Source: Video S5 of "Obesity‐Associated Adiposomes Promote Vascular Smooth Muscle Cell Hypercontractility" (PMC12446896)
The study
The authors isolate adiposomes (extracellular vesicles released by fat tissue) from visceral fat of lean and obese people and mice, and test what they do to small arteries and to vascular smooth muscle cells, including calcium, membrane potential and reactive oxygen species.

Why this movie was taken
It is one condition in a set comparing lean-donor adiposomes, obese-donor adiposomes, and obese-donor adiposomes without external calcium. Here cultured vascular smooth muscle cells (per the methods, human aortic) are given adiposomes from an obese person in 2 mM calcium. Cells are loaded with Fluo-4 AM, a dye that brightens when intracellular calcium rises. Left: grayscale fluorescence; right: the same field in pseudocolour (no colour key shown). Confocal, 40x water objective, 2 frames/s. The legend gives 15 s of baseline, then 90 s of exposure; the addition is not marked in the two frames seen. The printed clock runs from 00:01 to 01:42 (min:s). No scale bar is visible.

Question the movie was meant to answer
Does intracellular calcium signal change during exposure to these adiposomes, and if so when, where and how?

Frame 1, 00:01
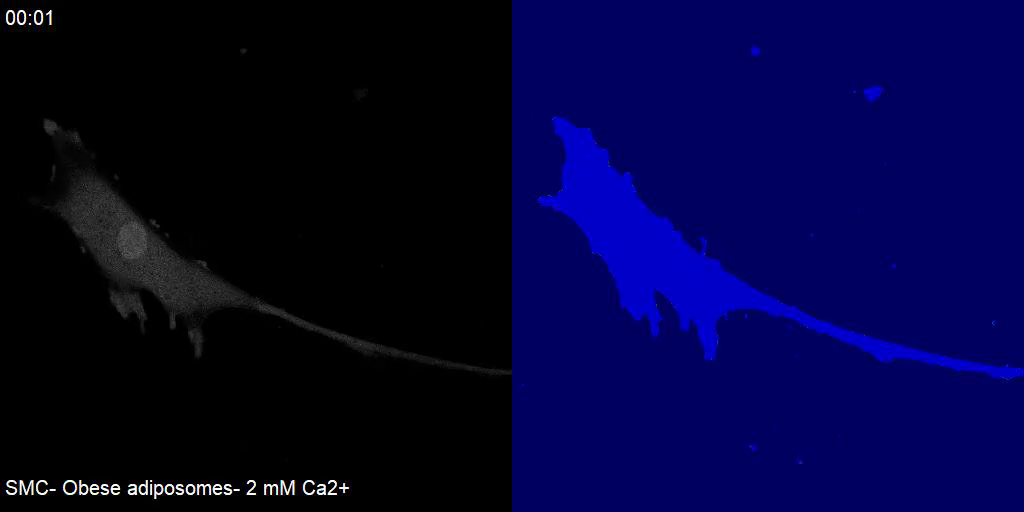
A single cultured vascular smooth muscle cell is resting, with its cytosolic calcium probably kept low against the 2 mM calcium outside. In smooth muscle generally, plasma-membrane pumps and Na⁺/Ca²⁺ exchange export calcium while SERCA loads it into the sarcoplasmic reticulum, holding the cytosol near 100 nM. Calcium can then enter through voltage-gated, receptor-operated or store-operated channels, or leave the reticulum through IP3 and ryanodine receptors. It binds calmodulin, which activates myosin light-chain kinase and drives contraction; in an artery wall this narrows the vessel.

The experiment asks whether adiposomes from an obese donor disturb this balance, and the matching calcium-free condition helps separate entry from store release.

At 00:01, within the stated baseline, Fluo-4 is dim through the cell body, the short protrusions and the long tapering process. The pseudocolour gives the whole cell exactly one value, as an image divided by itself would, so it cannot show whether calcium is evenly distributed. The oval nucleus is about one and a half times as bright as the cytoplasm; Fluo-4 often behaves differently in nucleoplasm, and organelles exclude it from part of the cytoplasm, so this need not mean higher nuclear calcium. The spread, elongated shape suggests an adherent, intact cell. Because Fluo-4 is not ratiometric, this frame serves as a reference for later change, without giving a concentration.

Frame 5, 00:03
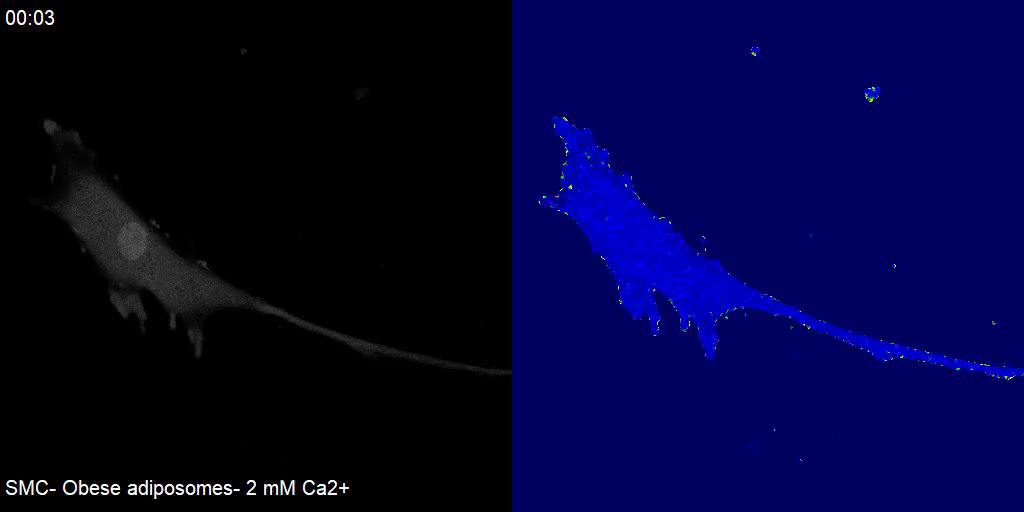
The smooth muscle cell remains at rest: Fluo-4 in the cytoplasm, nucleus and long process is indistinguishable from two seconds earlier, and the cell outline has not moved. Calcium extrusion and reticulum uptake are therefore probably still balancing leak, with no sustained rise or travelling wave visible.

The pseudocolour now shows tiny high-valued specks along the cell margin, which could suggest calcium entering beneath the membrane. However, they have no matching rise in the grayscale fluorescence, do not spread inward, and also ring the small particles lying off the cell. They are better explained as noise where the dye signal is very low, as happens when each frame is divided by a starting image (F/F₀).

This interval falls within the stated baseline, so it says nothing yet about the adiposomes.

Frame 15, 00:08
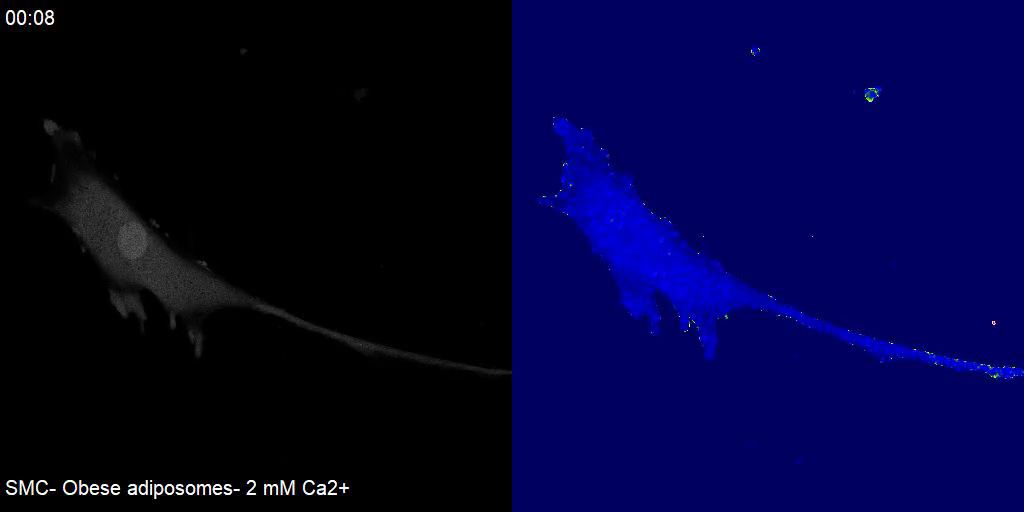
The smooth muscle cell is still holding its calcium steady. Fluo-4 stays level through the cell body, nucleus and long process, and no flash or wave crosses the cytoplasm in these five seconds. Some cultured smooth muscle cells fire spontaneous calcium waves or oscillations from their reticulum, so this quiet stretch makes a later rise easier to attribute to a stimulus, although a slow oscillator could still be between events.

The marginal specks come and go without spreading inward, and most have thinned out by 00:08, which supports noise over calcium entry. The ratio is slightly lower in the thin upper end and short protrusions than in the cell body. With no clear matching change in the grayscale Fluo-4 signal, this is probably mild bleaching or a small focus shift, not local calcium removal. The cell outline is unchanged, so there is no visible contraction. This is still within the stated baseline.

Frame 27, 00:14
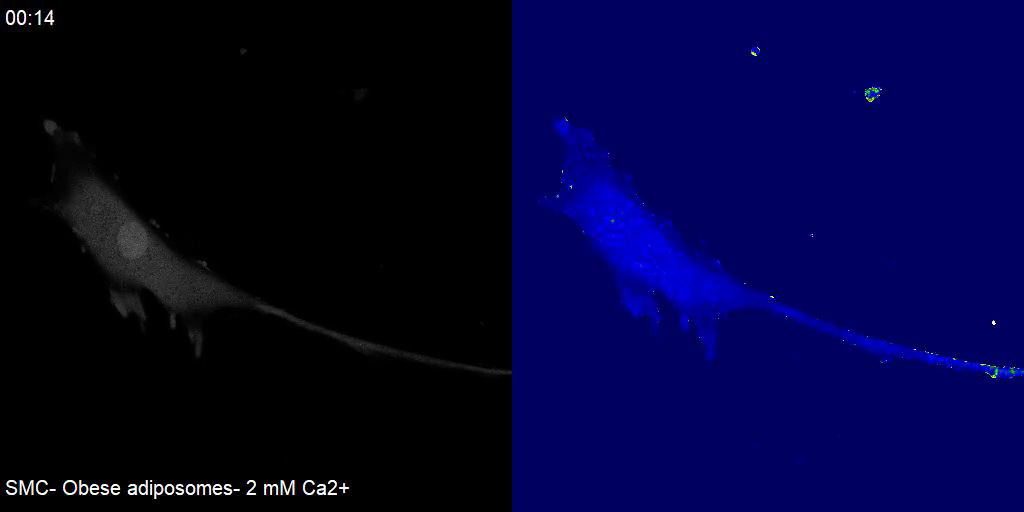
The smooth muscle cell reaches the end of its stated baseline still at rest. Fluo-4 stays level in the cytoplasm and nucleus, with no wave or flash, so calcium entry and leak still appear matched by extrusion and reticulum uptake. About 14 quiet seconds make a fast spontaneous oscillator less likely, though not a slow one.

The signal keeps slipping in the thin upper end, the neck and the near process, where it is down by roughly a sixth, while the thick cell body holds. A small focus drift would do this, because thin parts leave the optical plane first; uniform bleaching fits less well. The far end of the long process instead gains about a sixth in dim grayscale signal under a denser cluster of high ratio values. A slight tilt or movement of the process is likelier than local calcium entry, because the gain is small and does not spread.

One tiny point in the upper cell body stays raised for about two seconds without spreading. Calcium sparks in smooth muscle generally fade well within a second, so this is more probably a dye-holding organelle that shifted slightly, or noise.

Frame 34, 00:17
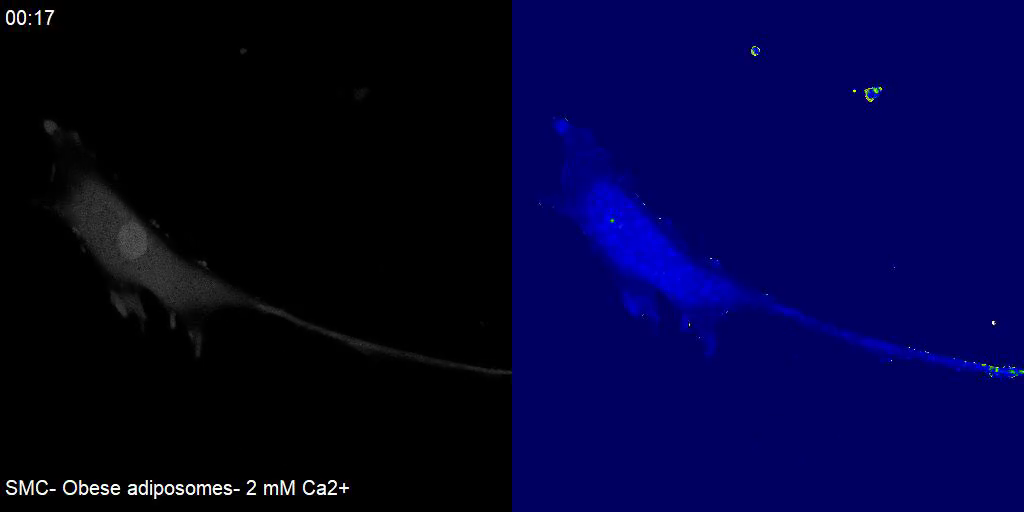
The smooth muscle cell has passed the stated 15 s addition point without a visible calcium response. Fluo-4 stays level in the cell body and nucleus, and no wave starts at any edge. The two seconds since then are too short to count as a negative result: vesicles must first mix and reach the membrane, and receptor-driven IP3 release in smooth muscle often takes seconds to begin. The silence only argues against immediate, large calcium entry, if adiposomes have arrived at all.

The ratio falls further in the thin upper end, the short protrusions and now the near part of the long process, while the thick body holds. This still fits focus drift, perhaps aided by fluid addition, better than local calcium removal.

The raised point in the upper body persists and strengthens slightly without spreading, which makes a calcium spark still less likely. Possibly a dye-excluding organelle moved away, letting dye-filled cytoplasm take its place.

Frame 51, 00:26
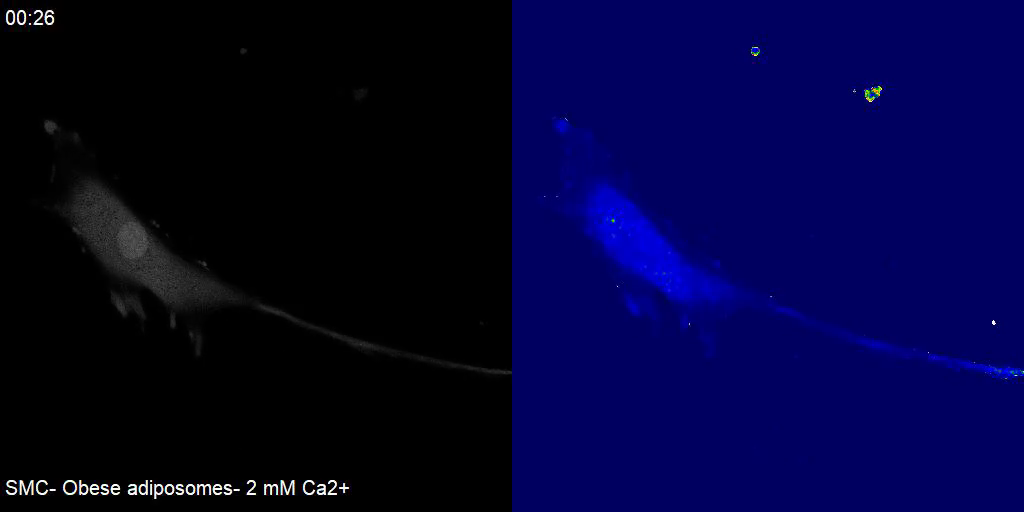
The smooth muscle cell still shows no calcium response about 11 seconds after the stated addition. Fluo-4 does not rise across the cytoplasm or nucleus, and no wave crosses the body or enters from the long process. If adiposomes have reached the membrane, this now weighs against a rapid agonist-like response, since IP3-driven release in smooth muscle usually begins within seconds. Slower routes remain open, such as vesicle uptake, lipid transfer or gradual depolarisation opening calcium channels.

The raised point in the upper body has lasted the whole interval, too long for a calcium spark. Fainter points join it from about 00:22, more clearly by 00:26 in the lower body, without spreading. The grayscale cytoplasm now looks more finely pitted, so dye-excluding organelles, perhaps mitochondria or vesicles, have probably shifted relative to the starting image. Focus drift could expose the same pattern, and would also fit the continued fading of the protrusions and near process. Local calcium release is less likely, but not excluded for the newest points.

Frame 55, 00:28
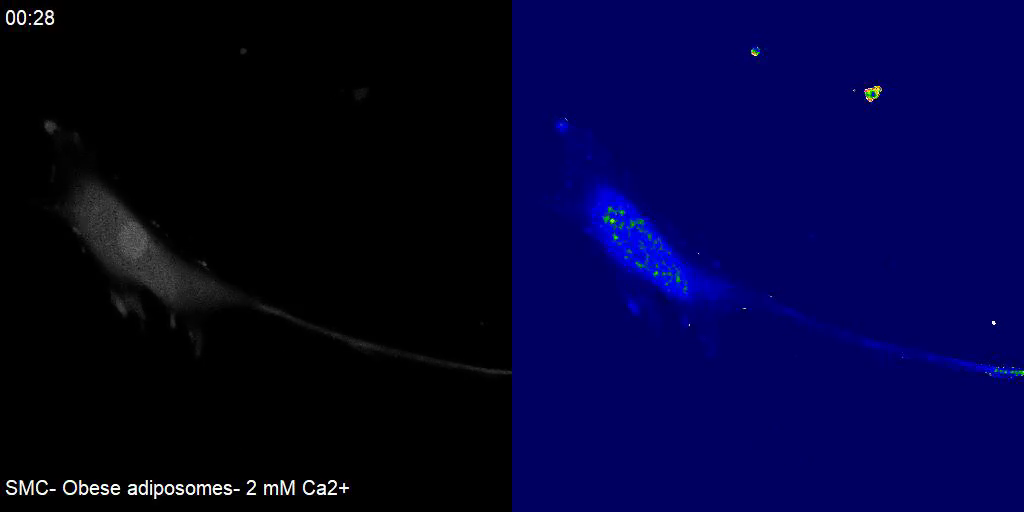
The smooth muscle cell is starting its first calcium rise, about 12 s after the stated addition. From about 00:27, Fluo-4 climbs by roughly a tenth in two seconds in both cytoplasm and nucleus, and the few raised points in the upper and lower body multiply, enlarge and partly join. A progressive ramp argues against flicker, and the simultaneous start in nucleus and cytoplasm, without a travelling front, argues against a classical wave. Patchiness need not mean many release sites: a slow, body-wide rise would cross a colour step unevenly. My earlier explanation, organelles shifting individually, therefore looks less adequate.

Focus drift could contribute, since the off-cell particles also gain signal while the near process stays low, but the nuclear edge is as sharp as before. If calcium is rising, entry or reticulum release could supply it; this condition alone cannot separate them. The cell has not visibly shortened.

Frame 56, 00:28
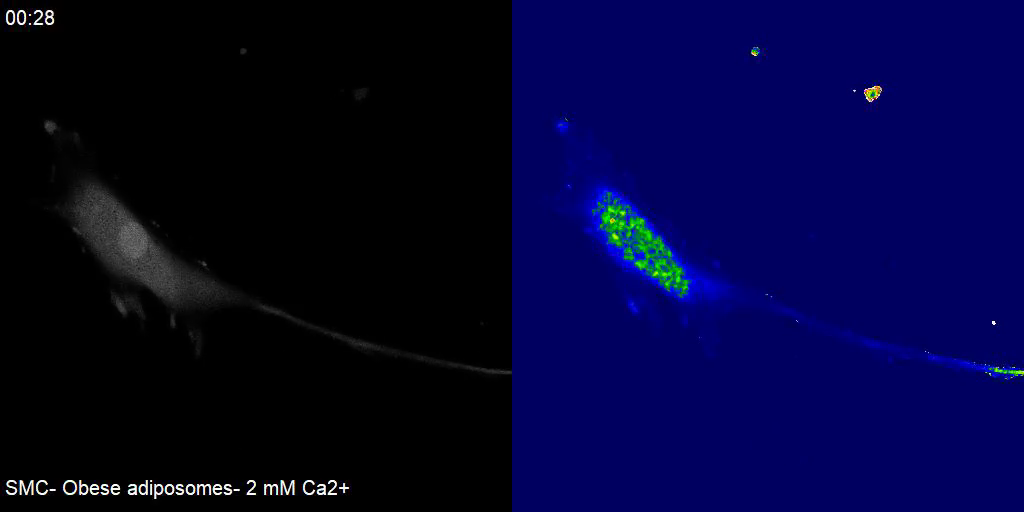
The smooth muscle cell's apparent calcium rise is now accelerating. In about half a second, the scattered raised points across the cell body, including over the nucleus, have merged into a nearly continuous patch. The grayscale Fluo-4 supports this: it steps up by more than a tenth in that half second and stands nearly a third above its start, in nucleus and cytoplasm alike. Both ends of the body rise together with no visible front, so calcium is probably climbing throughout the cytosol and reaching the nucleus quickly through its pores. Such a speed-up could come from calcium-induced release by the reticulum or from more channels opening, though the colour step exaggerates its suddenness.

The margins and near process lag. Entry at the membrane might be expected to show there first, but their dim signal could hide it. The far process gains at the same time as the body, too early for calcium diffusing out along its length, so it probably has its own source. An abrupt focus shift could add to the change, since the larger off-cell particle brightens too. The cell outline has not shortened.

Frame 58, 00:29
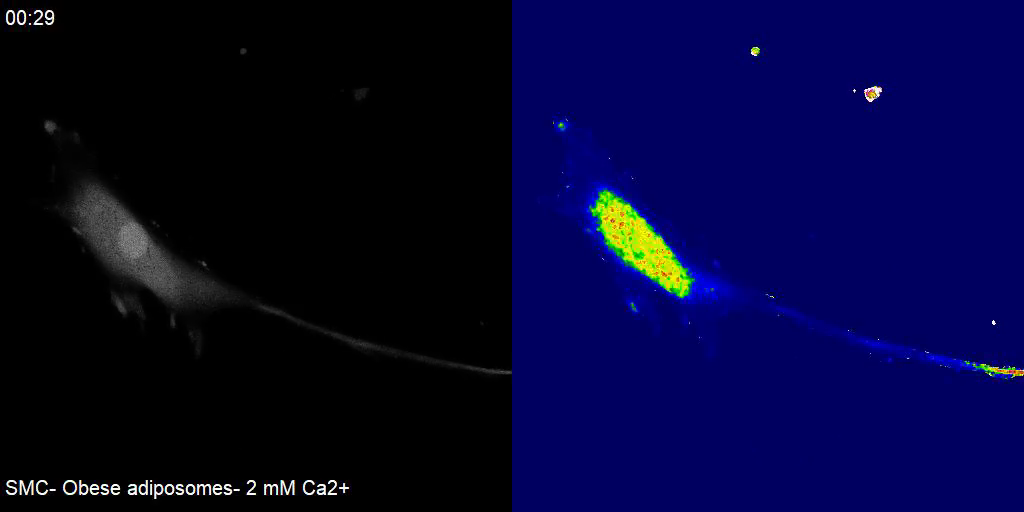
The smooth muscle cell's apparent calcium rise continues and steepens: within about a second Fluo-4 reaches about 1.6 times its starting level through the whole body. The grayscale image brightens by the same proportion, which supports a real rise. With no travelling front, calcium is probably increasing through many sites at once, by entry, reticulum release or both.

The nucleus gains in step with the cytoplasm on either side of it. Its ratio looks smoother, while scattered higher points lie in the cytoplasm, but this probably reflects the absence of organelles and the brighter, less noisy dye there; calcium seems to pass the pores with little delay.

The far process rises clearly and one short protrusion gains a point. The near process is still low, but it has stopped fading. This unevenness, and off-cell particles that also gain signal, keep a focus contribution possible. The cell has not visibly shortened; contraction would normally lag calcium by seconds.

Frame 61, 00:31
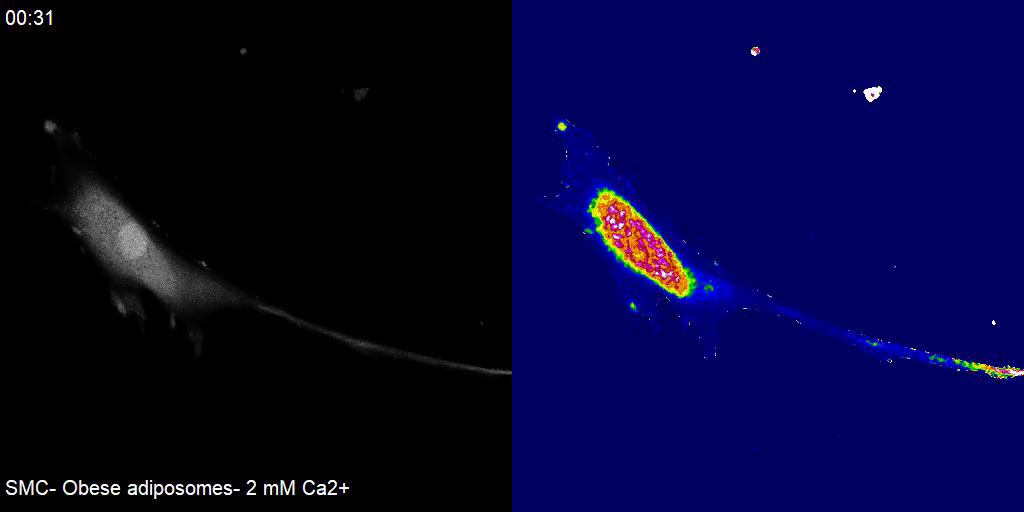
The smooth muscle cell's apparent calcium rise keeps building without a plateau. Fluo-4 passes twice its starting level, step by step over about a second and a half, in cytoplasm and nucleus together, so supply to the cytosol probably still exceeds pumping and reticulum uptake. The whole body climbs with no front. The highest ratio points are cytoplasmic patches on either side of the nucleus; reticulum release there is possible, but the nucleus as a whole gains just as much, so local dye differences or noise could give the same speckle.

The strongly raised area keeps nearly the same border, but the neck and near process, which had been fading, now turn upward a second or two after the body. Diffusion from the body, slowed by buffering, or a weaker local rise could do this, and it runs opposite to their earlier fading. The far process gains more strongly, and the upper protrusion's tip also gains. The off-cell particles rise too, which this cell's calcium cannot explain unless they are dye-holding cell fragments, so a focus contribution remains possible. The cell has not shortened.

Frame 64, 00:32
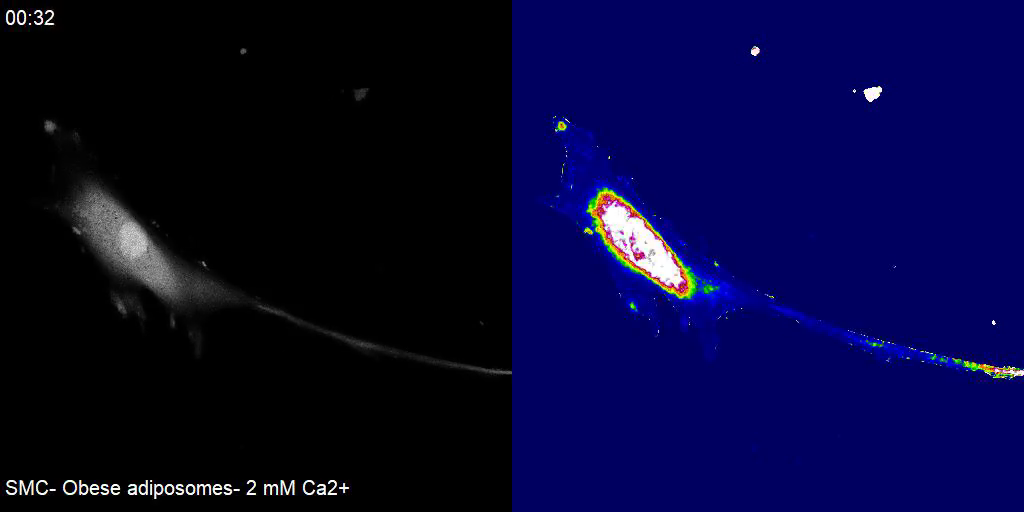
The smooth muscle cell's apparent calcium rise continues without clear slowing, about 17 s after the stated addition. Within about a second and a half, high Fluo-4 ratio spreads from scattered patches through nearly the whole central body, and the grayscale body now stands at about two and a half times its start. Supply to the cytosol therefore probably still outpaces extrusion and reticulum uptake. The patches fill in at both ends at once, without a front, which still suits many sources acting together.

The last small low area lies along one edge of the nucleus, while the nuclear interior has risen as much as the cytoplasm. A slight displacement of the nucleus against the starting image would leave such a rim, so it is not good evidence that calcium reaches the nucleoplasm late. Most of the body is now at the top of the colour scale, which hides local differences there.

The neck and near process rise too, by about a third over their level just before the response, but stay low in the ratio because they had already faded by a third. So the response reaches them, more weakly than the body. The off-cell particles gain again, so a focus contribution remains possible. The cell has not visibly shortened.

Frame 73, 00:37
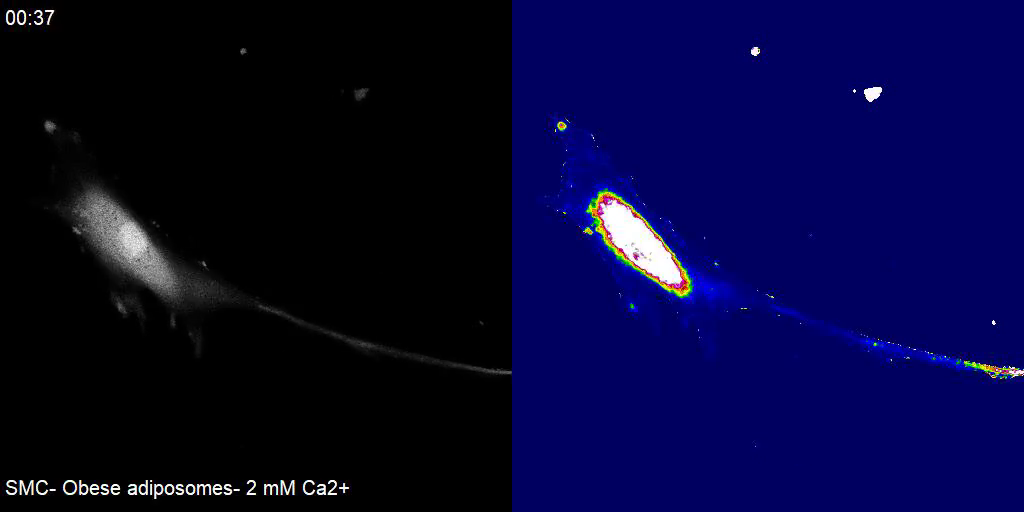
The smooth muscle cell's apparent calcium rise peaks and begins to reverse, about 20 s after the stated addition. Grayscale Fluo-4, which is not saturated, tops out at about 00:34 to 00:35, near three times its start in the nucleus and two to three times in the cytoplasm. By 00:37 it has dropped by some 3 to 8% throughout the body. If the signal is calcium, extrusion and reticulum uptake have overtaken supply. The ratio image hides most of this, because the body sits at the top of its colour scale, though the last low patch fills and then begins to reappear.

Cytoplasm and nucleus turn over within about a second of each other, so nuclear calcium is probably following the cytosol closely. The neck and near process also peak and then fall, somewhat ahead of the body and by a larger fraction. Stronger local removal could do this, but calcium held high next door should feed the neck by diffusion. A change in focus, or in the height of the cell, would also fit, since the fine cytoplasmic pattern differs from that before the rise. The cell has not visibly shortened.

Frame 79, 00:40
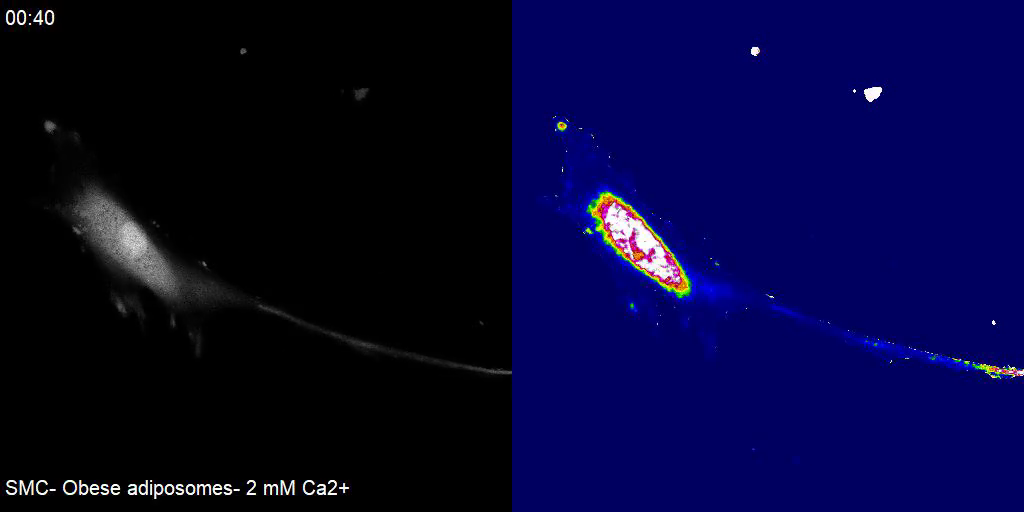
The smooth muscle cell is now clearing its apparent calcium rise quickly, so removal from the cytosol clearly exceeds supply. Grayscale Fluo-4 drops by 11 to 13% in three seconds, in nucleus and surrounding cytoplasm alike, while the low patch at the nucleus widens and further low patches open toward both ends of the body. This steady fall continues the turn seen at 00:35. The low patch follows one edge of the nucleus, as a slightly displaced nucleus would produce, so it need not mean that calcium is removed locally there.

Calcium pumps, Na⁺/Ca²⁺ exchange and SERCA could drive the fall, helped by inactivating channels or partly emptied stores. The decline is gentler than the rise, which roughly tripled the nuclear signal in about seven seconds. The off-cell particles fall too, but by only about half as much, so a shared focus or illumination change would not account for all of the body's decline. The cell has not visibly shortened.

